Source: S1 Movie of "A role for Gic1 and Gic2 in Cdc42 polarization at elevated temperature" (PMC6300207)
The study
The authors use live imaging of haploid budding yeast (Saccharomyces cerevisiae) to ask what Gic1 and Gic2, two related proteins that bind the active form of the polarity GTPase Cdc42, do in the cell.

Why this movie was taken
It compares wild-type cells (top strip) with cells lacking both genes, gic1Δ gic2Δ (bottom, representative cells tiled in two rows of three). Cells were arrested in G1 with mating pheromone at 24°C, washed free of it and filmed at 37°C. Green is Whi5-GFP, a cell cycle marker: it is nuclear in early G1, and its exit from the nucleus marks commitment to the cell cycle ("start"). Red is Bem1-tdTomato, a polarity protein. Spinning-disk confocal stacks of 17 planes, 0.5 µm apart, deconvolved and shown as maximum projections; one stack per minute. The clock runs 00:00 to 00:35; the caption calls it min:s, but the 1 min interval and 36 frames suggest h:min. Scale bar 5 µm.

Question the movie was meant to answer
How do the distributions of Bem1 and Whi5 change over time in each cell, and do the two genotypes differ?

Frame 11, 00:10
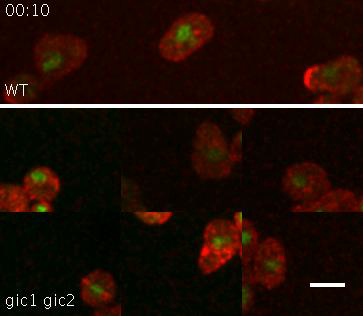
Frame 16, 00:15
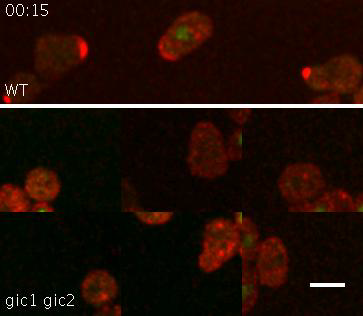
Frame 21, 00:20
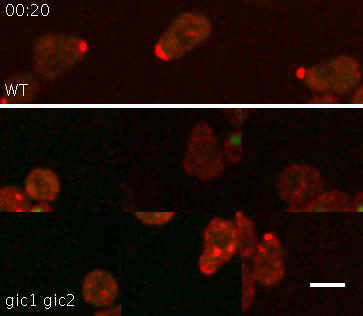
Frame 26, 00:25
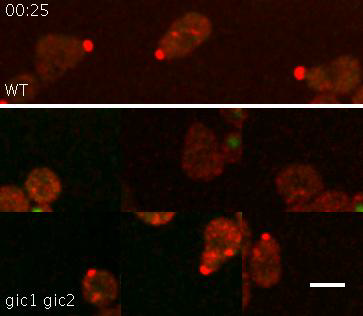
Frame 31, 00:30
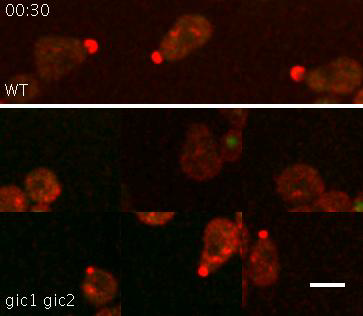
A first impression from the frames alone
Mutants pass start but do not promptly build a Bem1 site. Frames: all six mutants lose half their nuclear Whi5 at about 00:09 to 00:11, within the wild-type range, yet lasting Bem1 sites appear in only three, at about 00:18 to 00:23; three have none by 00:35. In wild type Bem1 rises within about two minutes of half exit. Inference: the Gic proteins act between CDK activation and cluster growth, so losing them uncouples two events that are normally almost simultaneous. This is the movie's main contrast, but it rests on nine selected cells.

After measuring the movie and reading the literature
Yeast lacking Gic proteins polarize late or never
In this movie all six yeast cells lacking Gic1 and Gic2 commit to the cell cycle on time at 37°C, but three assemble the bud-site protein patch some minutes late and three not at all, which is the main result the source paper already plots from 56 wild-type and 66 mutant cells.

Budding yeast gathers Cdc42 and its scaffold Bem1 into one patch after start, the commitment step marked by Whi5 leaving the nucleus. The reader saw that cells without Gic1 and Gic2 pass start on time yet lack a prompt Bem1 site.

In this movie that is right, with limits. Whi5 half-exit falls at 00:09-00:15 in three wild-type cells and 00:10-00:12 in six of six mutants. With one linking rule for every cell, wild-type sites are in place around half-exit; the site that buds comes 5-6, 8-9 and 13 minutes after it in three of six mutants, and three of six have none in the 24-25 minutes left.

Several measurements cut against a stronger statement. In S2, three of six mutants exit Whi5 later than every wild-type cell, two of them at 00:43-00:44, so 'on time' belongs to this movie. The 5-6 minute mutant lag overlaps wild type in S2 and in the published curves, and the 8-9 minute one overlaps the published curves. One mutant, M4, holds a Bem1 spot from about start until 00:24 and loses it as the bud site appears about 4 µm away; a wild-type cell also has side spots. My edge-restricted test in S2 and S3 missed visible sites and is discarded. By eye, two of six S2 mutants bud by 01:19, and three of three suppressed mutants in S3 polarize.

The best explanation is that Gic loss impairs polarization itself at 37°C. That rests on the paper's counts: 58% of Bem1 mutants never polarize, and those that do take a median of 13.5 minutes against 7.5. Mechanism is untested here. The reader's placement of Gic between CDK activation and cluster growth is only partly supported: 202 of 340 mutants held before start also lack a Bem1 site, where 456 of 514 wild-type cells have one. Lower Cdc42, about 0.7 of wild type at 37°C in Fig 3B, remains a possible contributor, although the authors report no significant difference.

None of this is new. The movie illustrates the paper's main result, and Fig 2B-C is the proposed check, in 56 wild-type and 66 mutant cells. The nearest outside paper I opened, a review, also places Gic upstream in Cdc42 polarization. Only M4's possible losing cluster, one of six cells, is undescribed in the text I read, and it would need z-stacks of many cells.

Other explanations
1. Clusters form but fail to last or mature. For: 1 of 6 mutants (M4), side puncta in M5. Against: 0 of 3 in M1-M3; WT2 has side spots too. The authors leave it open ('establish and/or maintain'). About 20% as a contributor.
2. Cell selection or pheromone release creates the contrast. For: nine chosen cells, WT here faster than the published WT median. Against: Fig 2B (56 and 66 cells) and suppressed mutants through the same protocol (Fig 5B, 75 cells). About 3% as the whole cause.
3. Bleaching, focus or scaling hides sites. Against: same rule finds M4-M6 in the same mosaic; M4-M6 medians steady; dim sites in M1-M3 below 1.8 times median cannot be excluded. About 3%.
4. Less Cdc42. For: Fig 3B plots Cdc42 at about 0.7 of WT at 37°C after 6 h (n=3), and the paper says extra Cdc42 rescues growth. Against: authors report no significant change and Bem1 is about 1.0. About 12% as a contributor; not testable here.
5. Heat stress blocks polarization: the authors think it unlikely; untested. About 10%.
6. Mutants delayed in the cycle generally. Against: 6 of 6 Whi5 exits in range here; for: 3 of 6 late in S2. Cannot explain sites missing 24 min or more after exit. About 5%.

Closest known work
PMC6300207 (source, opened): the same finding in larger samples; nothing of the main claim is left as new.
PMC7328677 (review, passages opened), nearest outside the source: Gic1/2 act in parallel with Rsr1 in Cdc42 polarization before start and stabilize Cdc42-GTP at the membrane, citing Kang et al. 2018 Mol Biol Cell (not open, not read; probably the source's ref. 45). Same upstream role; differs in the stage and in the triple mutant.
PMC5536948 (passages opened): Bem1 accumulation needs Cdk1 activation and follows Whi5 export by about 12 min at Cdc24-recruitment sites; no gic mutants in the passages read.
PMC4728132 (passages opened): several Cdc42 clusters compete to one within 1-2 min and can relocate; kin to M4, no gic mutants in the passages read.
PMC6449940 (abstract opening only): Gic proteins in polarized secretion.

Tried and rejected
Per-cell maximum/median curves with cell-specific thresholds failed for WT3 (cap before start), M5 (bright body) and several S2/S3 cells, and called M4 prompt (lag 1) by following its early spot. Replaced in S1 by common thresholds. The same linking restricted to the cell edge in S2 and S3 failed its positive control: it misses visible WT bud sites and picks up neighbours and image borders, so it is void and no absence in S2/S3 is drawn from it; only its Whi5 times are used, and S3 cell S3 is excluded even for that (half-exit 3 or 14 depending on crop). S2 m3's automatic onset (lag 26) rejected: no pole visible. S3 lags (WT 0-5, suppressed 6-10) are rough, go slightly against full equality with WT, and are not used; one S3 WT cell has a Bem1 crescent while Whi5 is still nuclear. Guess at the id of Kang et al. failed.

